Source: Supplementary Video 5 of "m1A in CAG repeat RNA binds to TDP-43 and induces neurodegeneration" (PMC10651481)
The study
The authors measure m1A in RNA with CAG repeats, and test in cells, worms, flies and with purified protein whether this modification affects TDP-43 and neurons.

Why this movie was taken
It is one of four photobleaching (FRAP) movies (Videos 5–8) of droplets formed in vitro by recombinant TDP-43–eGFP, without RNA or with synthetic (CAG)7 RNA carrying 0, 1 or 3 m1A. The shared caption does not say which condition is in which file; from the order, this is probably the no-RNA sample, but that is unsure. There are no cells. Green is TDP-43–eGFP. Droplets were formed in buffer with 10% dextran as crowding agent and imaged on a coverslip by confocal microscopy (100× oil objective). A circular region in a droplet is bleached with a 488 nm laser. Single panel; no clock or scale bar is visible in the frames supplied, and the frame interval is not stated.

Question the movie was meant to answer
Does fluorescence in the bleached region change over time after bleaching, and if so how fast and how completely?

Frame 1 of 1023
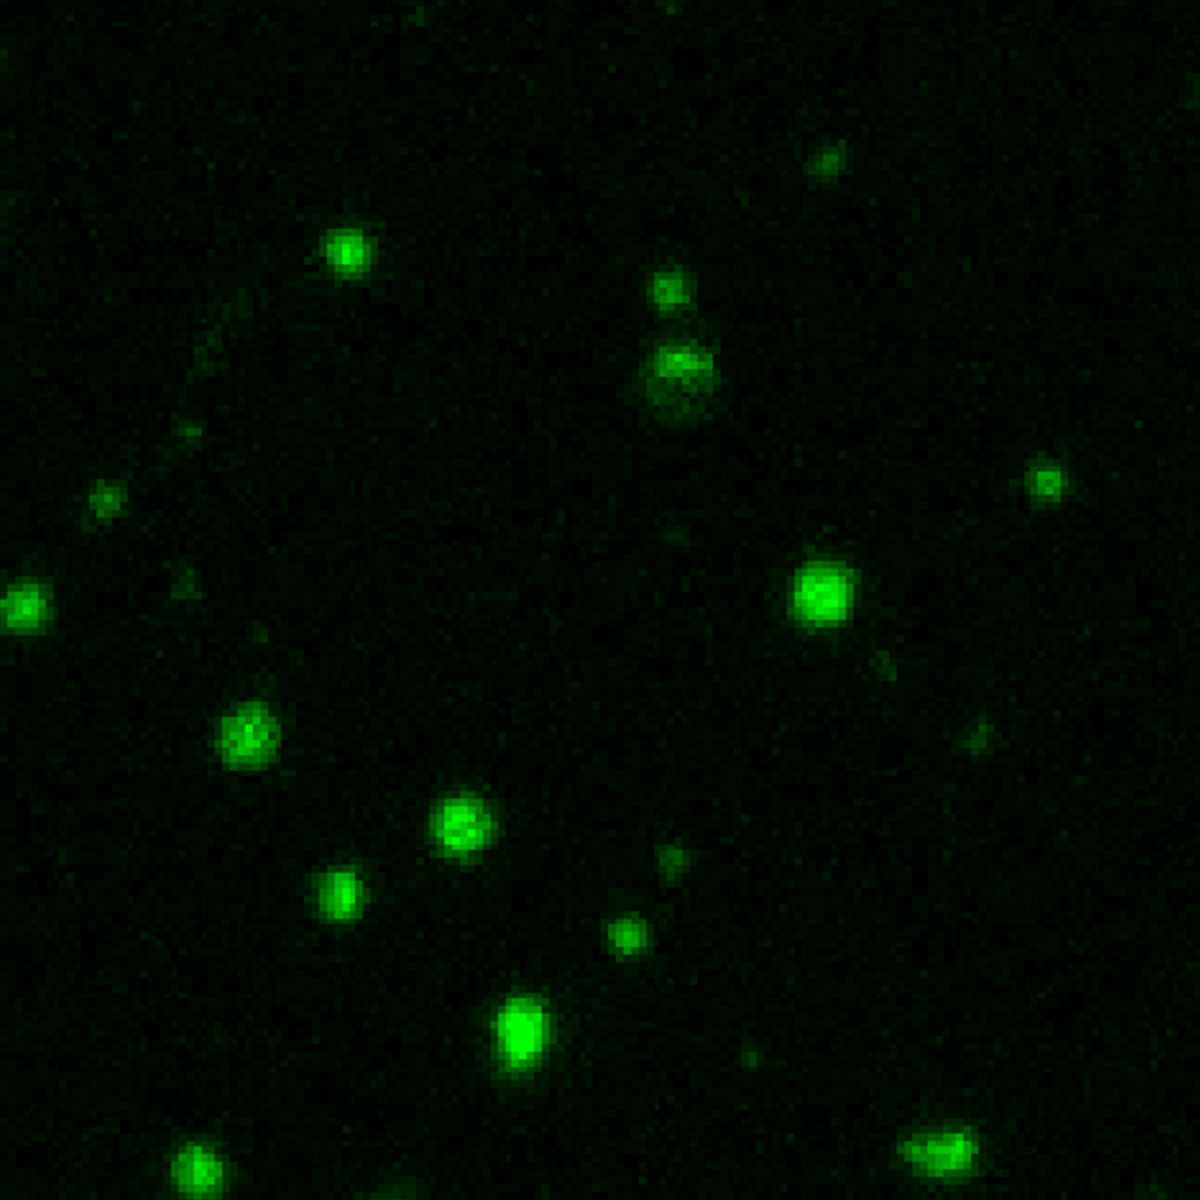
Purified TDP-43–eGFP has demixed from buffer into dense droplets, leaving a protein-poor solution between them. TDP-43 has an oligomerizing N-terminal domain, two RNA-recognition motifs and a disordered, prion-like C-terminal domain. In other work, weak, reversible contacts, many of them through the C-terminal domain, drive condensation; here dextran favours it by crowding. Full-length TDP-43 without cofactors often gels quickly, however, with little fusion and weak recovery after bleaching [PMC12930980]. With no cells, chaperones or ATP-driven machinery, anything that moves does so by diffusion, flow or binding and unbinding.

The droplets are well separated, and their intense eGFP signal against a nearly dark surround shows strong partitioning of the protein into the condensed phase. Most are compact and round, as surface tension would make a liquid, although at this resolution small gels could look similar. Two elongated bodies may be touching or incompletely fused pairs. Faint spots are probably smaller or out-of-focus droplets.

The bleach has very probably already been made. The widest droplet keeps a bright cap, while the TDP-43 opposite carries only about a quarter of the cap's signal; the sister recovery movies likewise open with one sharply darkened droplet. Bleaching destroys fluorescence without removing the protein, so recovery will require unbleached TDP-43 to exchange in, from the rest of the droplet or from solution. Its rate reports mobility, and any lasting deficit suggests an immobile fraction or a depleted fluorescent pool.

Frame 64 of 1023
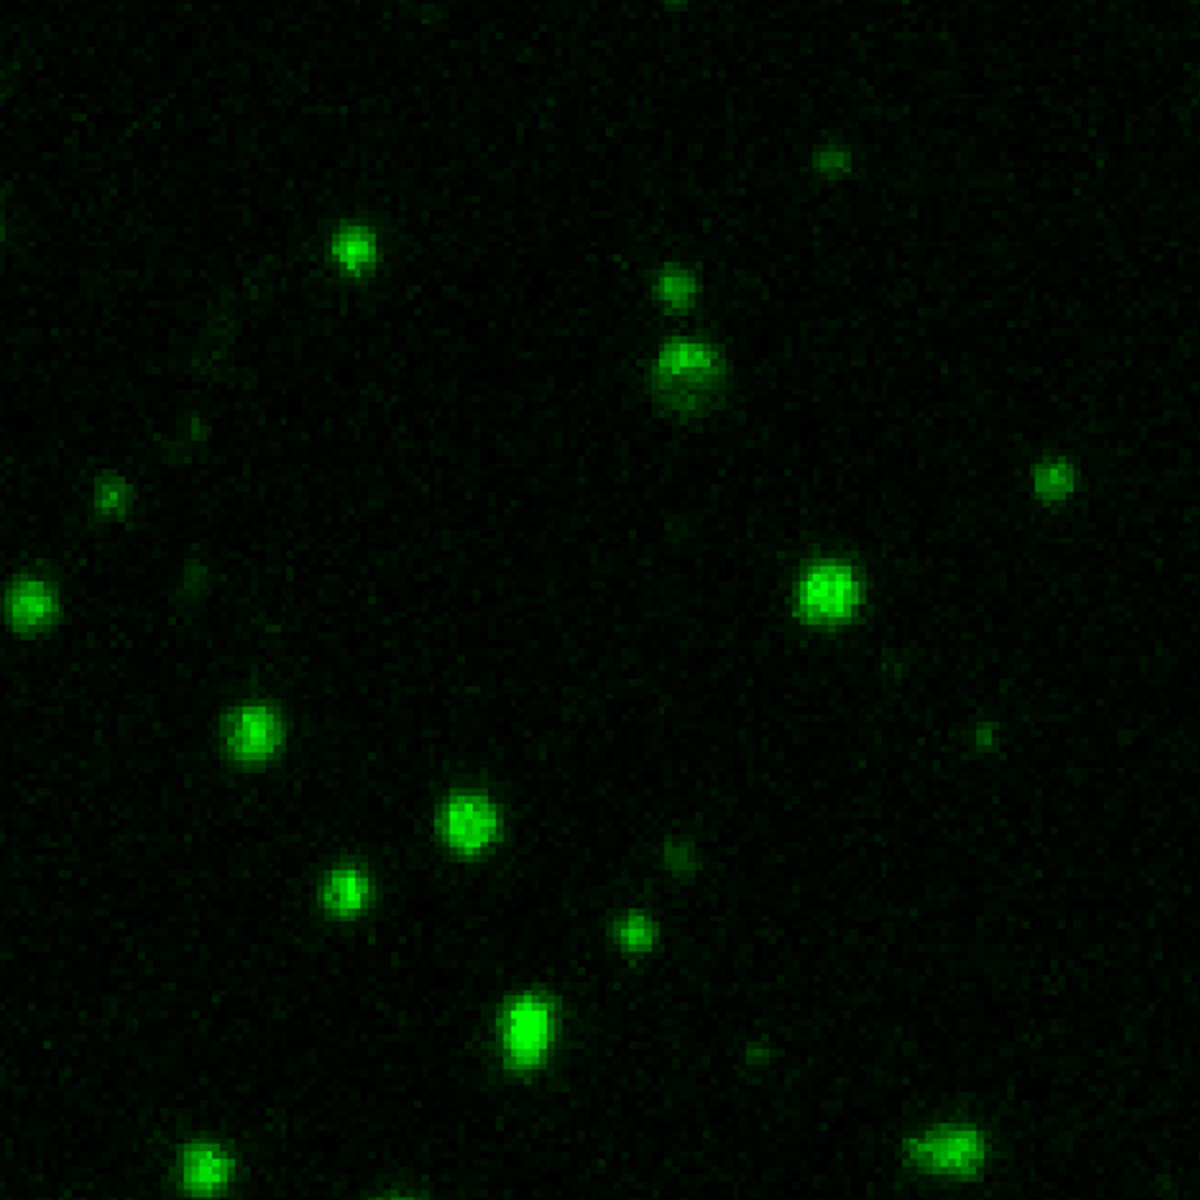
The TDP-43 droplets keep their separation, shape and brightness, with no fusion visible. All shift together by a small, equal amount, which is stage drift or bulk displacement rather than individual Brownian motion, so they are probably resting on the coverslip.

The half-dim droplet is the informative one. The file holds each exposure for about 64 frames, so this is only the second independent view, but the dim side is on the same side as before, which makes a momentary scanning artefact unlikely and fits a bleach made before the movie began. Unbleached TDP-43 has at most begun to fill the dark region: its signal is slightly higher, at about 0.3 of the cap's, but the gain is close to the noise and the cap reads a little higher too. Mixing is then still far from complete, on a timescale whose length in seconds is unknown.

The elongated bodies have not rounded up, which fits slow relaxation, or neighbours that merely touch.

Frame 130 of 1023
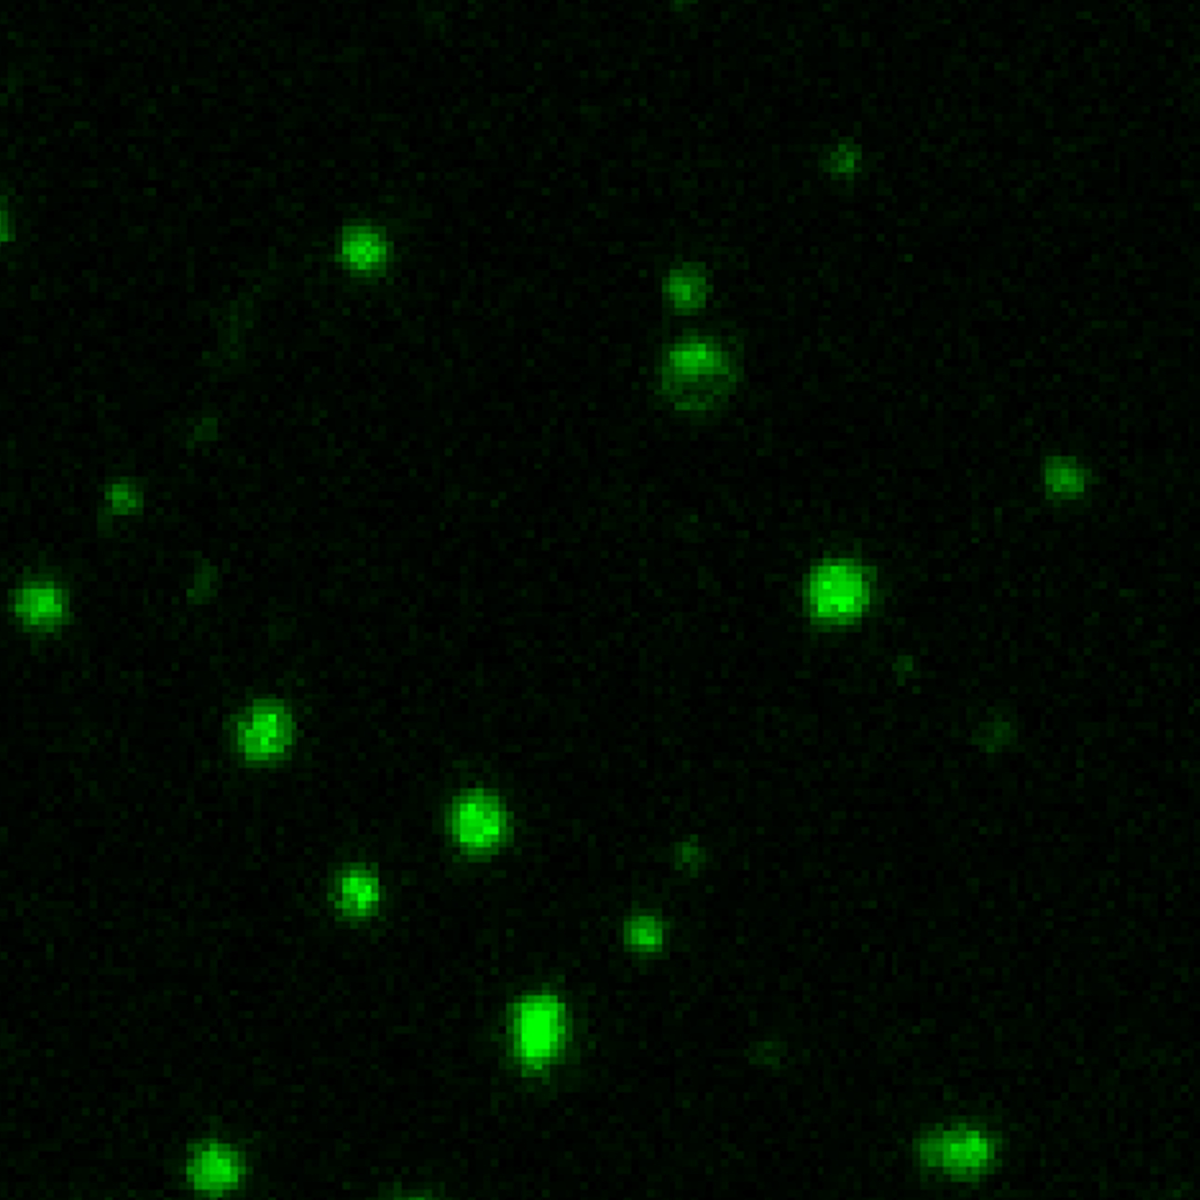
TDP-43 in the half-dim droplet is still not visibly mixed: after another 66 frames the bright cap and dim side keep the same orientation, with no clear rise on the dim side. The slight gain suggested at frame 64 has not grown into a trend, so it should be treated as noise for now. If this is the bleached droplet, labelled protein is crossing from the bright half slowly relative to the interval covered, perhaps because multivalent contacts make the condensate viscous or partly gelled. An optical cause for the dim half remains possible, and without a time scale no rate can be given.

The other large droplets hold their brightness, so imaging itself is bleaching little TDP-43–eGFP. All droplets shift sideways together again, consistent with drift of a settled sample. The small droplet beside the half-dim one remains separate, and the elongated bodies stay elongated, so neither fusion nor rounding is evident.

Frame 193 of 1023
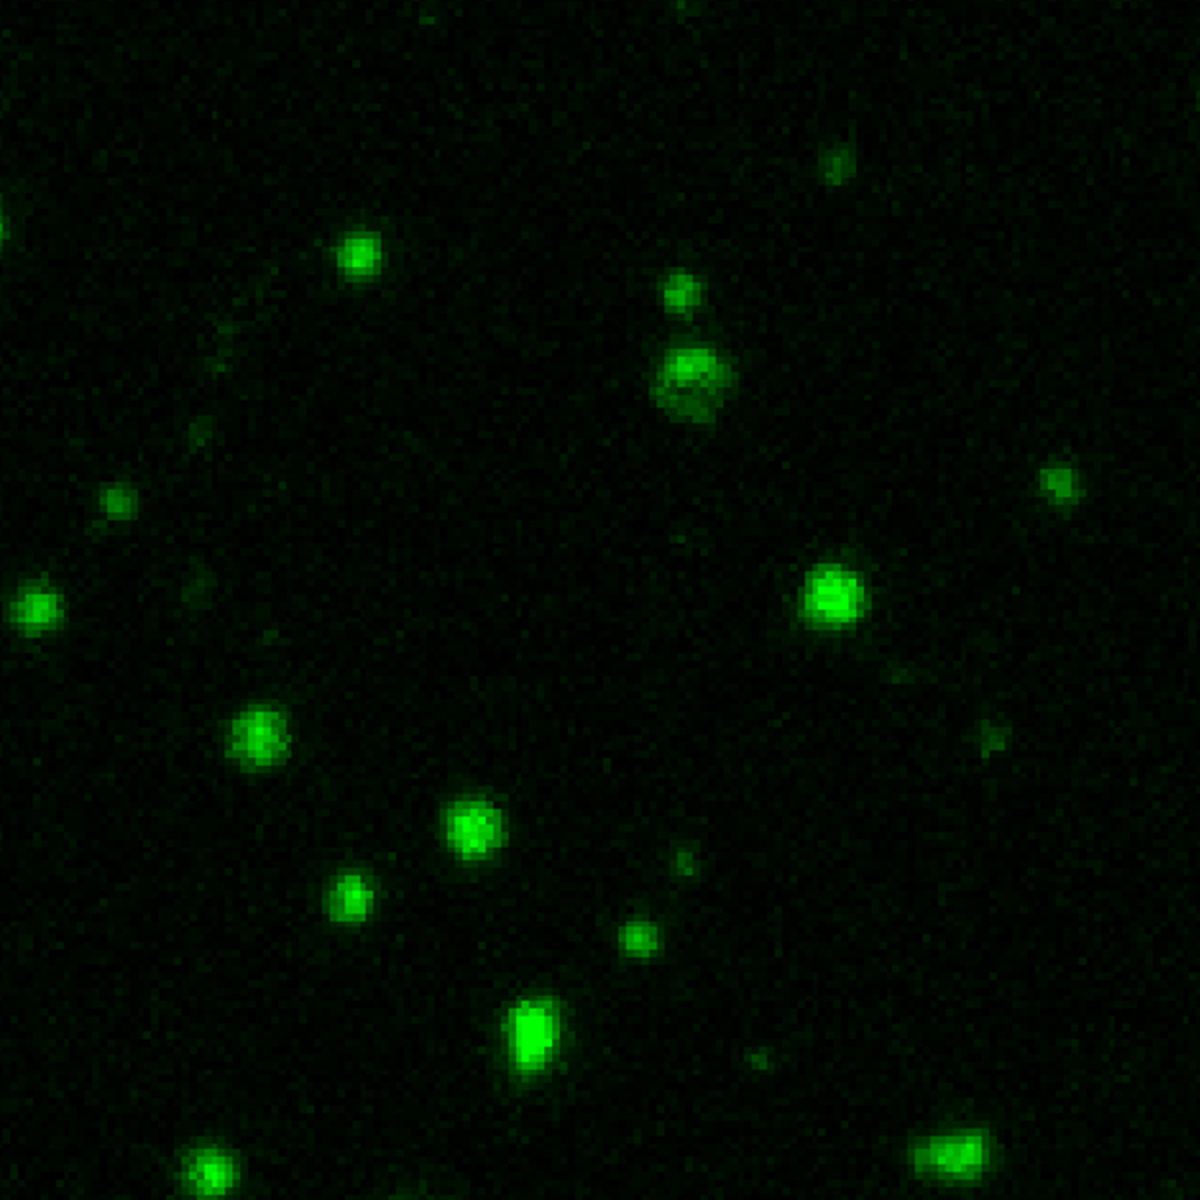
TDP-43 carrying intact eGFP has begun to refill the half-dim droplet. Measured against the unbleached droplets, the dim side now carries about 40% more signal than at frame 130, and the whole droplet about a quarter more, though the cap is still some 2.7 times brighter and on the same side. The cap has not dimmed; it reads somewhat brighter as well. Simple trading of protein between cap and dim side in the imaged plane would darken the cap, so some fluorescent TDP-43 probably also arrives from the surrounding solution or from parts of the droplet above or below focus. Return of eGFP from a reversible dark state could add to the rise. The little neighbouring droplet also looks slightly brighter, so a local focus change could contribute. Either way, mixing remains far from complete.

The other droplets keep their brightness and spacing, moving only with the shared drift. The elongated bodies still have not rounded, and no droplets fuse, so their shapes give no new evidence of liquid flow.

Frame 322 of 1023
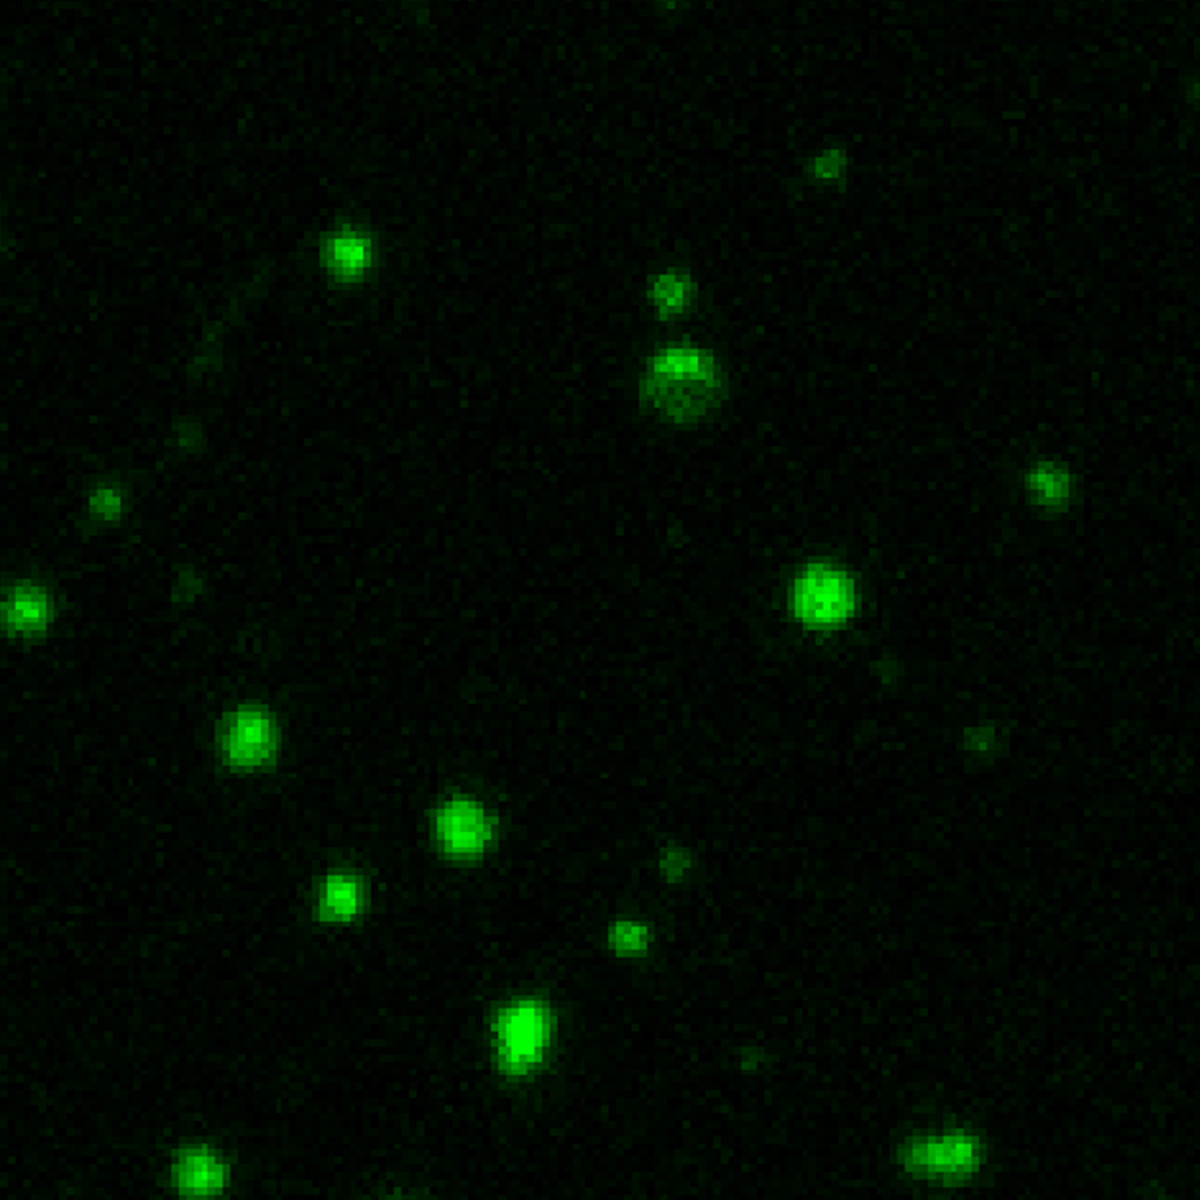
TDP-43 in the half-dim droplet has held the fluorescence it had regained by frame 193 without clearly adding to it. The dim side still carries about 0.35 of the cap's signal, and both sides stay above their level at frame 130. The small neighbouring droplet has lost its apparent gain while this droplet has kept its own, so a shared focus change explains the earlier step less well, and real exchange explains it better.

Cap and dim side now complete one smooth, round outline. This favours a single droplet bleached off-centre over two overlapping ones, with the protein still present but much of its eGFP dark. If so, unbleached TDP-43 moves only slowely even inside the continuous dense phase, as expected if clustered contacts make it viscous or partly gelled, and supply from the dilute phase is also slow or sparse over this interval.

The large unbleached droplets stay bright while a few small ones look slightly dimmer, more likely from focus than from dissolution. None fuse, and the elongated bodies still have not rounded.

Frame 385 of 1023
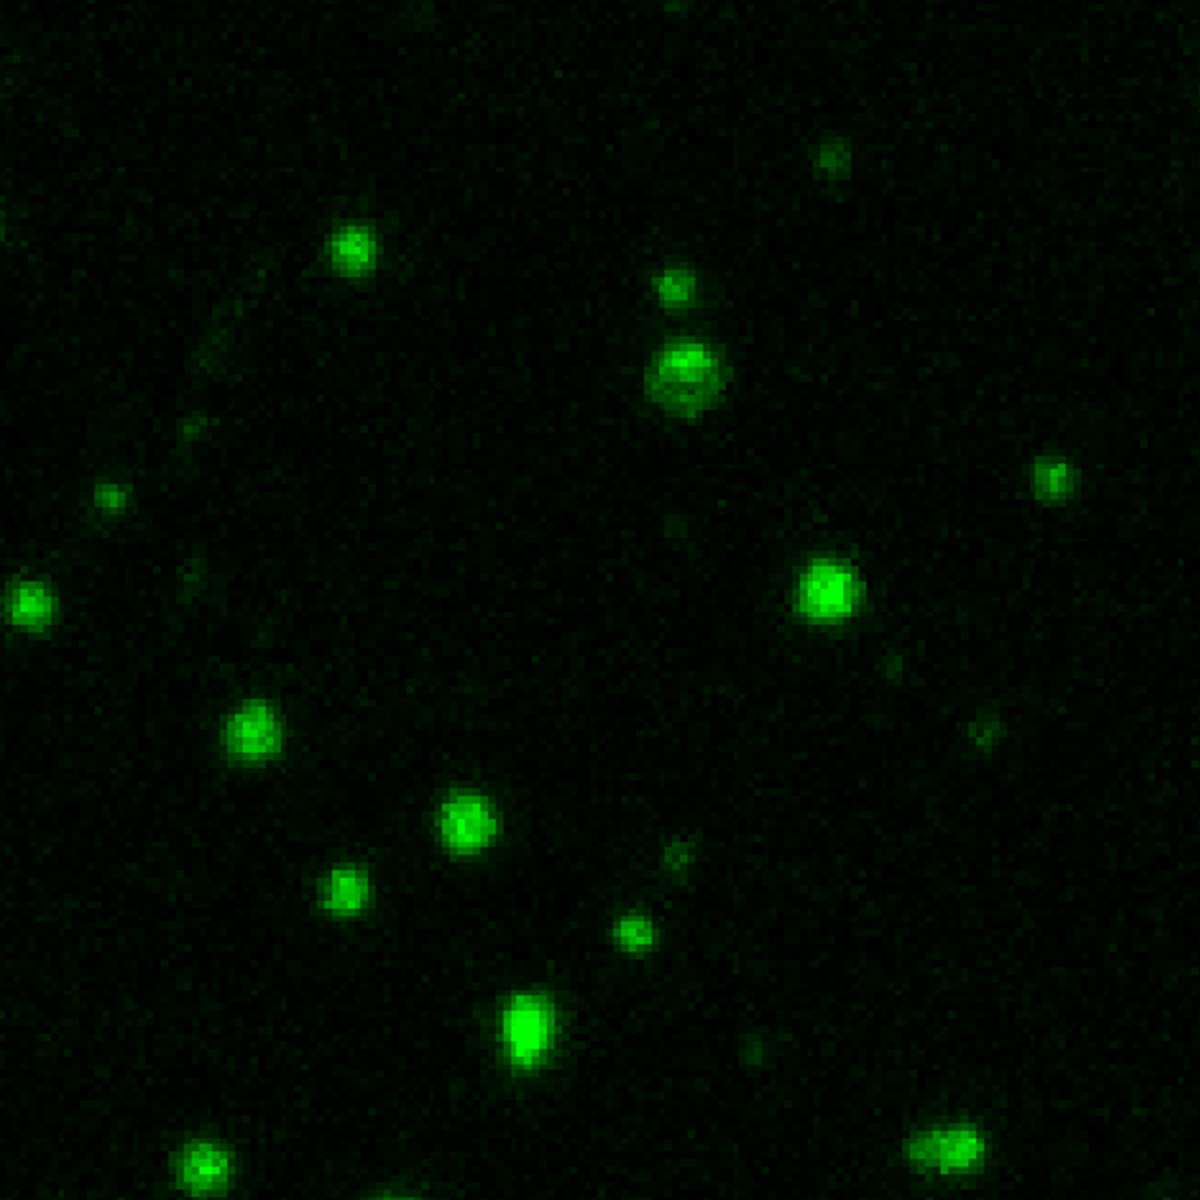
Fluorescent TDP-43 has entered the dim side of the half-dim droplet in a second clear step. That side now carries about 40% more signal than at frame 322, measured against the unbleached droplets, and reaches about 0.44 of the cap's. Its far edge has brightened too, leaving the darkest patch just inside it; the pattern would fit unbleached protein creeping in from the cap with some entering across the droplet surface from solution, though the rim is close to the noise. The cap has not paid for the gain: it is at least as bright as before, so the droplet as a whole has gained signal. The cap still clearly outshines the rest, so recovery is far from complete and internal exchange remains slow relative to the interval covered.

The unbleached droplets keep their brightness and spacing while drifting together, so general photobleaching or a large focus change is unlikely to distort the comparison. The elongated bodies still have not rounded, and no droplets fuse.

